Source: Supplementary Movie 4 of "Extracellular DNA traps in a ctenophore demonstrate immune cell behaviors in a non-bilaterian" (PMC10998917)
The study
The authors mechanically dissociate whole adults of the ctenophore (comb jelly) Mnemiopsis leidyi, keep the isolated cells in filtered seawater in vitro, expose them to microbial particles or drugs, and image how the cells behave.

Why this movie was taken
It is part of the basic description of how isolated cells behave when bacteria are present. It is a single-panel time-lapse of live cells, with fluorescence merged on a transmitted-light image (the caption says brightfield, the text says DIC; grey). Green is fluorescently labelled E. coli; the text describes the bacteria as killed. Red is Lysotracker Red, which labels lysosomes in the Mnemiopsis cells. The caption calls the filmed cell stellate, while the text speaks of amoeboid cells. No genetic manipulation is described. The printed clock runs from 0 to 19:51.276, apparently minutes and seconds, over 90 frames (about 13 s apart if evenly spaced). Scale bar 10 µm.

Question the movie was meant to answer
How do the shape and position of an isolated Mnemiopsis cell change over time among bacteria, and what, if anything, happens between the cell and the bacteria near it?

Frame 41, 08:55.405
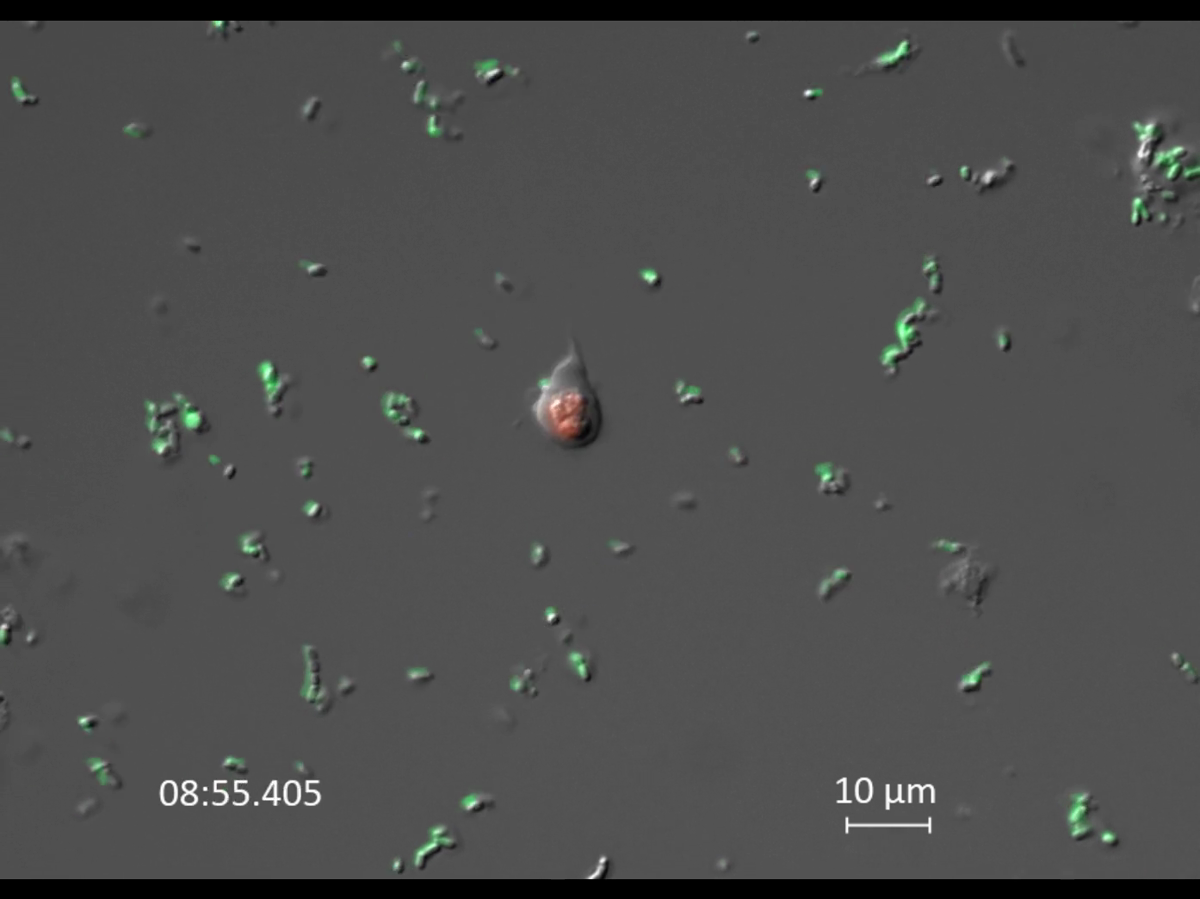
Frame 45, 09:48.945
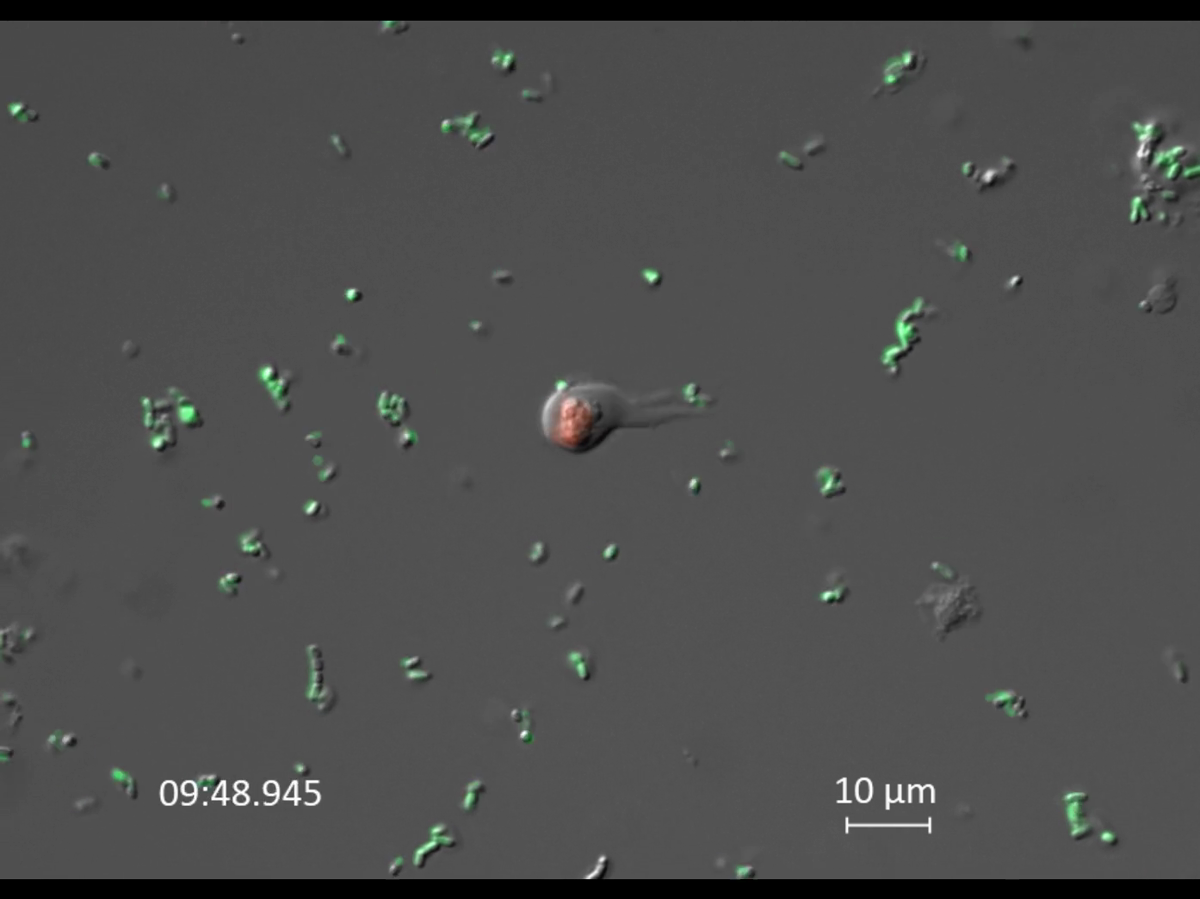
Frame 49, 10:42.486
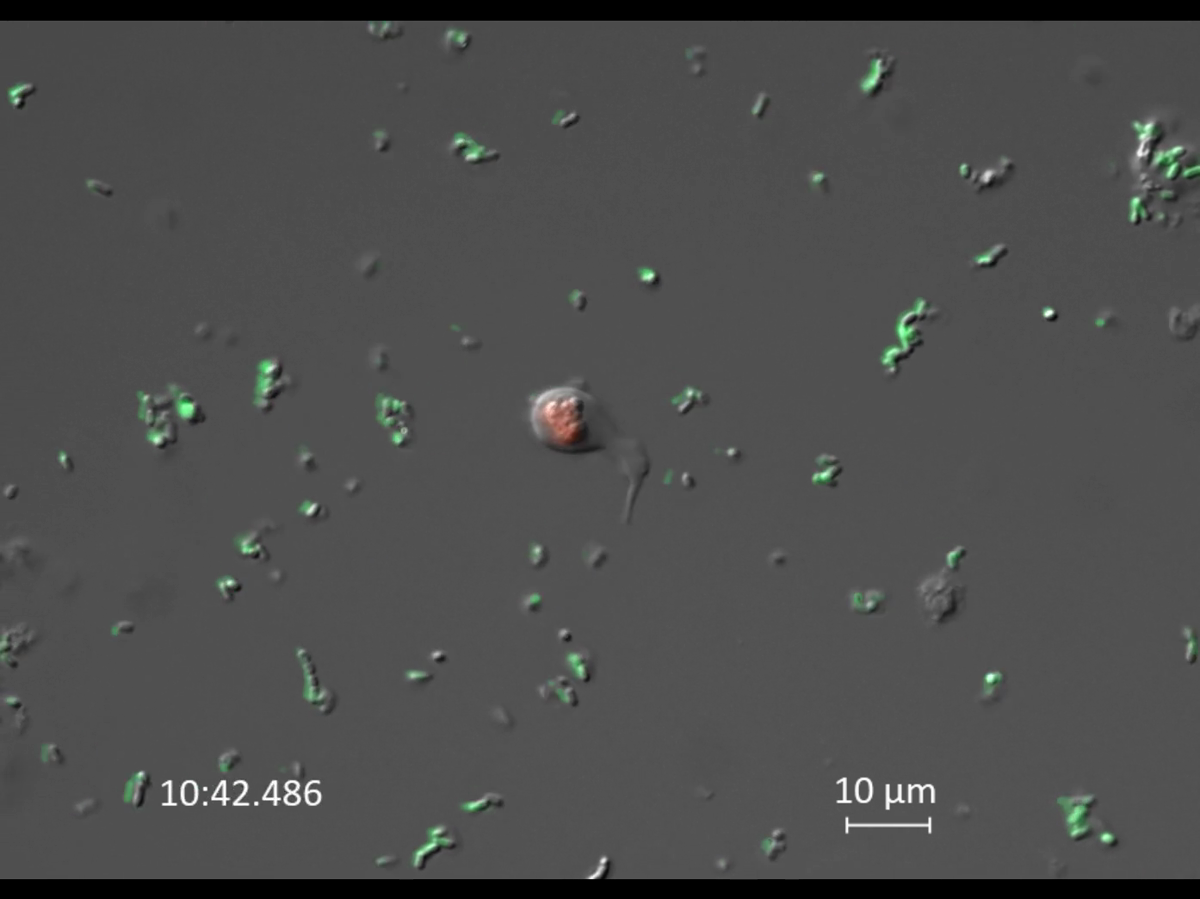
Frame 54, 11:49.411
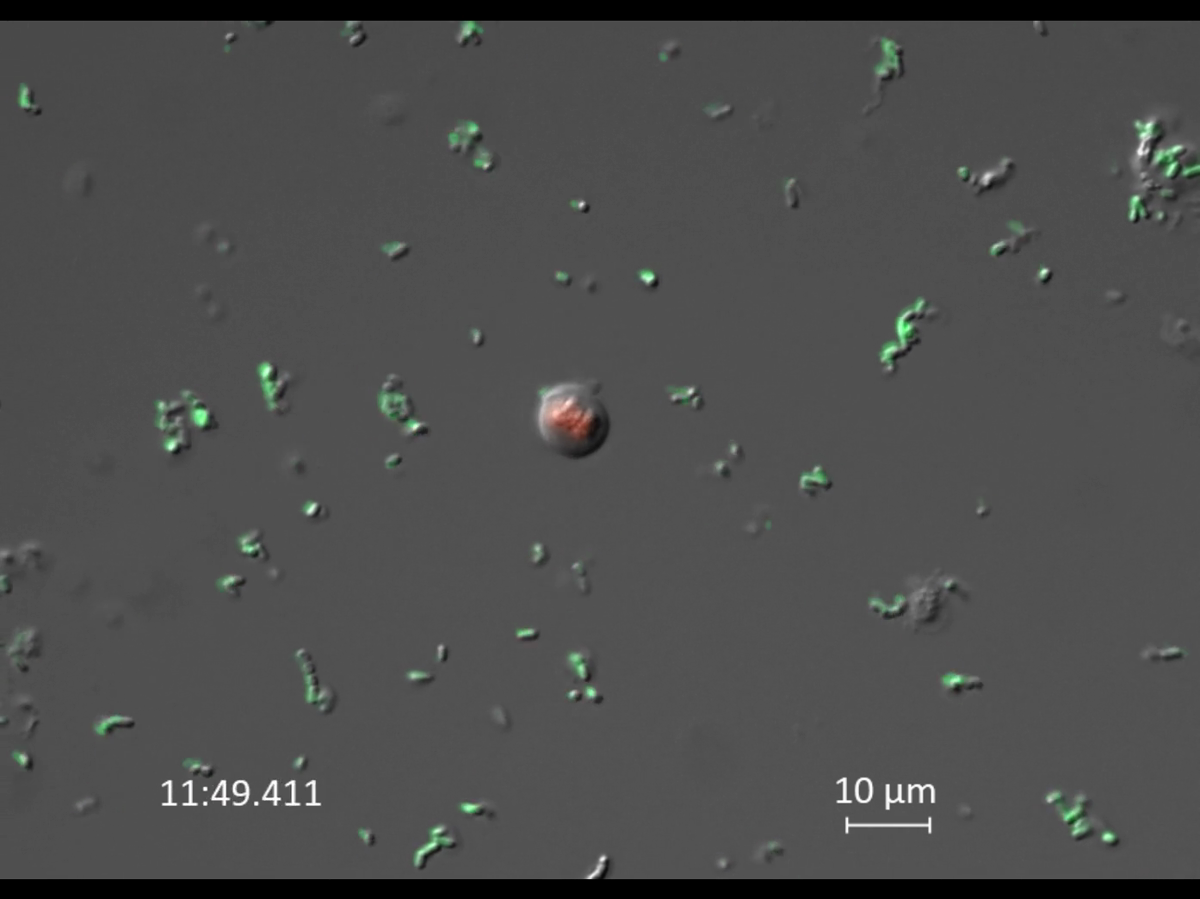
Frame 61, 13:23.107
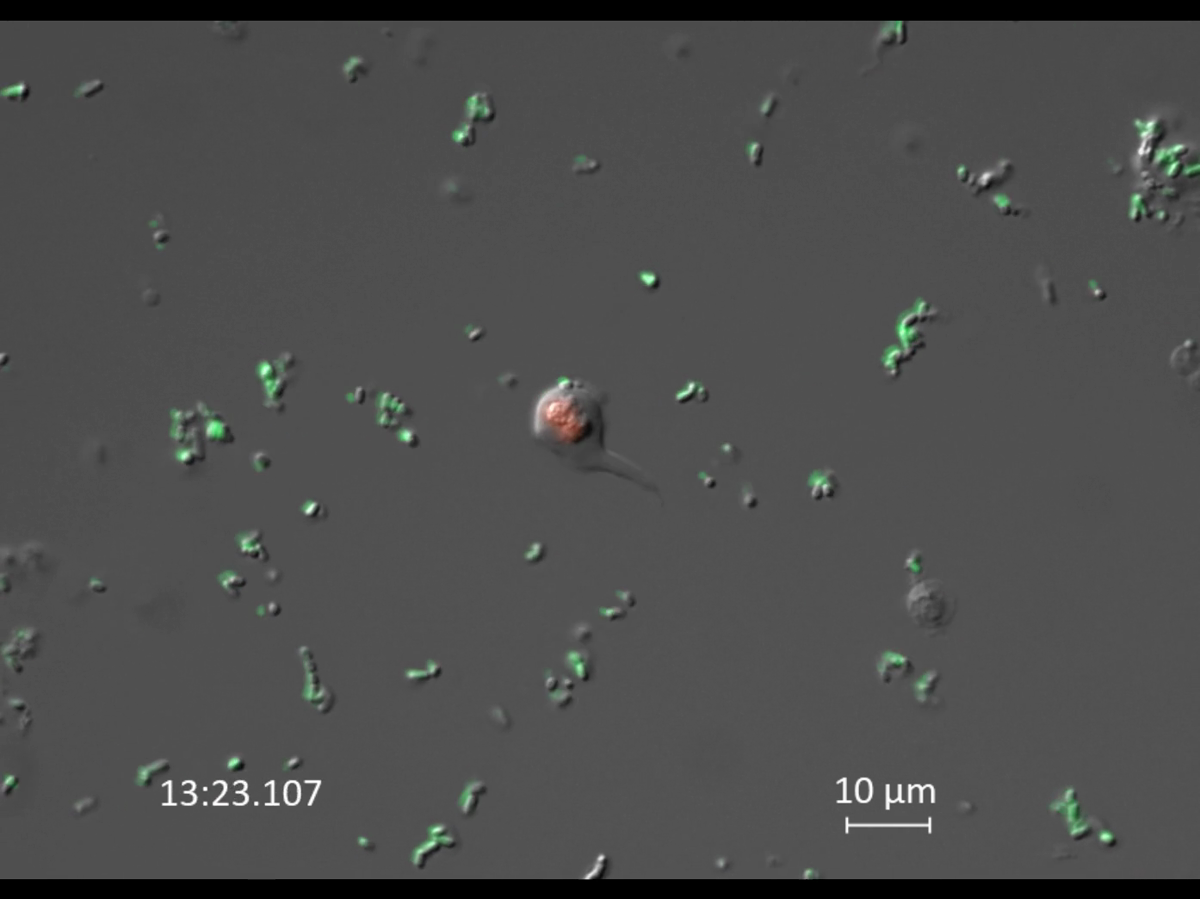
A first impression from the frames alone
A long, flexible process sweeps about half a turn around a stationary cell, at least twice in the same sense. Frames: the process turns about half a turn around the body between frames 41 and 51 (roughly 2 min). A similar-sense sequence runs from frame 79 to about 87, although it passes through a retracted state near frame 84. Between frames 56 and 61 the sweep runs the opposite way, and around frames 67-74 it reverses. The body shifts only 1-2 µm. Established: ordinary filopodia usually extend and retract with limited swinging, whereas some macrophage and growth-cone filopodia rotate or sweep by actin-myosin activity at the base. Inference: a free extension pivoting on an anchored body may be a way to scan a disc of water or glass wider than the cell, a stationary sampling strategy rather than crawling. The reversals argue against a fixed rotary motor, and simple flow should bend loose debris the same way.

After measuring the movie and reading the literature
Comb-jelly phagocyte swings one arm around itself
In one filmed cell, a rounded comb-jelly phagocyte that stays in one place swings a single long flexible arm through about half a turn, reverses it and later swings it again, while the body does not turn with the arm and the bacteria around it show no clear matching flow.

This rests on one cell. Speed, cytoskeleton and inhibitor tests that would settle the mechanism cannot be run on this file, and the sweep did not repeat in the four other live movies.

The filmed Mnemiopsis cell is ragged and many-pointed for about eight minutes, then rounds up and carries essentially one long process at a time. A polar kymograph shows its direction changing smoothly. From frame 38 to 51 it turns clockwise by 243 degrees with no backward step above 3 degrees; frames 41-51 give 168 degrees, the first reader's half turn. From 55 to 63 it turns about 160 degrees the other way, then wavers. From 78 it turns clockwise again, net 225 degrees by frame 90. The third sequence is weaker: at 84-86 the long process collapses and a new thin one appears further round, so only about 143 degrees can belong to one process.

Is the cell simply turning? Not in the long stretches. The lysosome texture turned -35, +44 and -34 degrees in frames 41-51, 55-63 and 78-84, each time opposite to the process (3 of 3), by a method that recovers a synthetic 25-degree turn. But in frames 38-42 and 63-68 the texture turned with the process, so those parts may be body turning. Is it flow? Mobile bacteria show no clear drift along the process or its tip motion, although an injected shift is detected; the largest value, in the first sweep, is 1.9 standard errors. Weak local currents remain possible. Stage drift and repeated frames are excluded.

Movies 1-3 show spread cells whose processes shift by tens of degrees. In Movie 5 a rounded cell turns its one process about 57 degrees before bursting, with its body turning about 53 degrees too, which fits the authors' "spinning".

The best reading is that a weakly attached pseudopod actively shifts its base round a stationary cell. That is inference: at 13.4 s per frame, growth on one side with loss on the other could look the same, and forks at 45 and 51 hint at it. A search function is unsupported: bacteria lie near the tip, but no clear capture and delivery was seen.

The source paper says cells manoeuvre pseudopodia to engulf bacteria and spin before ETosis; the passages and Figs 1-3 do not describe the sweep. Supp. Fig. 2 was not opened. Sweeping filopodia are known in mammalian cells and rotating fine protrusions in Dictyostelium. What is left as new is a broad-based, reversing sweep in one ctenophore phagocyte: real, modestly interesting, and a new case of a known kind.

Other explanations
1. New processes replacing each other at advancing angles. For: real replacement at 84-86, forks at 45 and 51. Against: continuous shape in 41-51 and 57-63. About 0.18 for A and B; about 0.8 for the second half of C.
2. Whole-cell rotation with the process fixed. For: texture turns with the process in 38-42 (+63 of +83 deg) and 63-68 (+76, +58), and in Movie 5 (+53, +57). Against: opposite body turn in 3 of 3 long stretches; attached bacterium has no net turn in A. About 0.05 for the long stretches, favoured for those shorter parts.
3. Passive bending by flow or Brownian swinging. For: flow along the process in A is 1.9 SE above zero. Against: the other five estimates are within about 1 SE of zero, with a positive control. Slow or local eddies below about 1 px/frame are not excluded. About 0.07.
4. Stage drift, focus change or repeated frames: drift <5 px, no repeats. Focus loss hides the process at times but cannot make a sweep. <0.02.
5. Early ETosis, as in Movie 5 (round, one process): the Movie 4 cell does not burst by frame 90. Not testable.

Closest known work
Nearest opened: PMC8960877 (by keyword): filopodia rotate and sweep by twist of their actin shaft, mean 0.4+/-0.4 deg/s when free; it cites macrophage filopodia sweeping at 1.2 rad/s and growth-cone filopodia at about 0.016 Hz. Same: free protrusion sweeping about an anchored base, proposed exploratory role. Differs: thin mammalian filopodia, mostly one-handed, about the protrusion's own base. Left as new: a broad-based pseudopod travelling round the rim and reversing, in one ctenophore cell.
PMC5736583 (opened by keyword): Dictyostelium fine protrusions rotate right-handed about the cell's radial axis; pseudopodia excluded; different axis and scale.
PMC3791455 (abstract only): macrophage filopodia hook surface-bound E. coli and a lamellipodium lifts it; capture rather than sweeping.
PMC10998917 (source): pseudopod manoeuvring and nuclear spinning, no sweep found.
Searches on ctenophore stellate cells, rotating pseudopods, hemocytes and circus movements found no closer match. Circus movements (a bleb travelling round a rounded embryonic cell) are a lead from memory only.

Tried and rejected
Flow of free bacteria as the driver (not clearly aligned; 1.9 SE in sweep A; injected shift recovered at 70%). Rigid body rotation for the long stretches; not rejected for 38-42 and 63-68. The red-cluster offset as a rotation marker was too noisy because the fitted centre jumps when the process widens the body. Kymograph peaks are unreliable with no process visible (frames 52-54, 73-77). A completed full turn from 51 to 55: faint blur at left in 52, nothing in 53-54, continuity not shown. A fixed handedness: B is opposite to A and C. Texture registration is weak (correlation 0.54-0.75) at 65-67, 74 and 78-79. The first Movie 2 run ran out of memory, redone with every third frame.

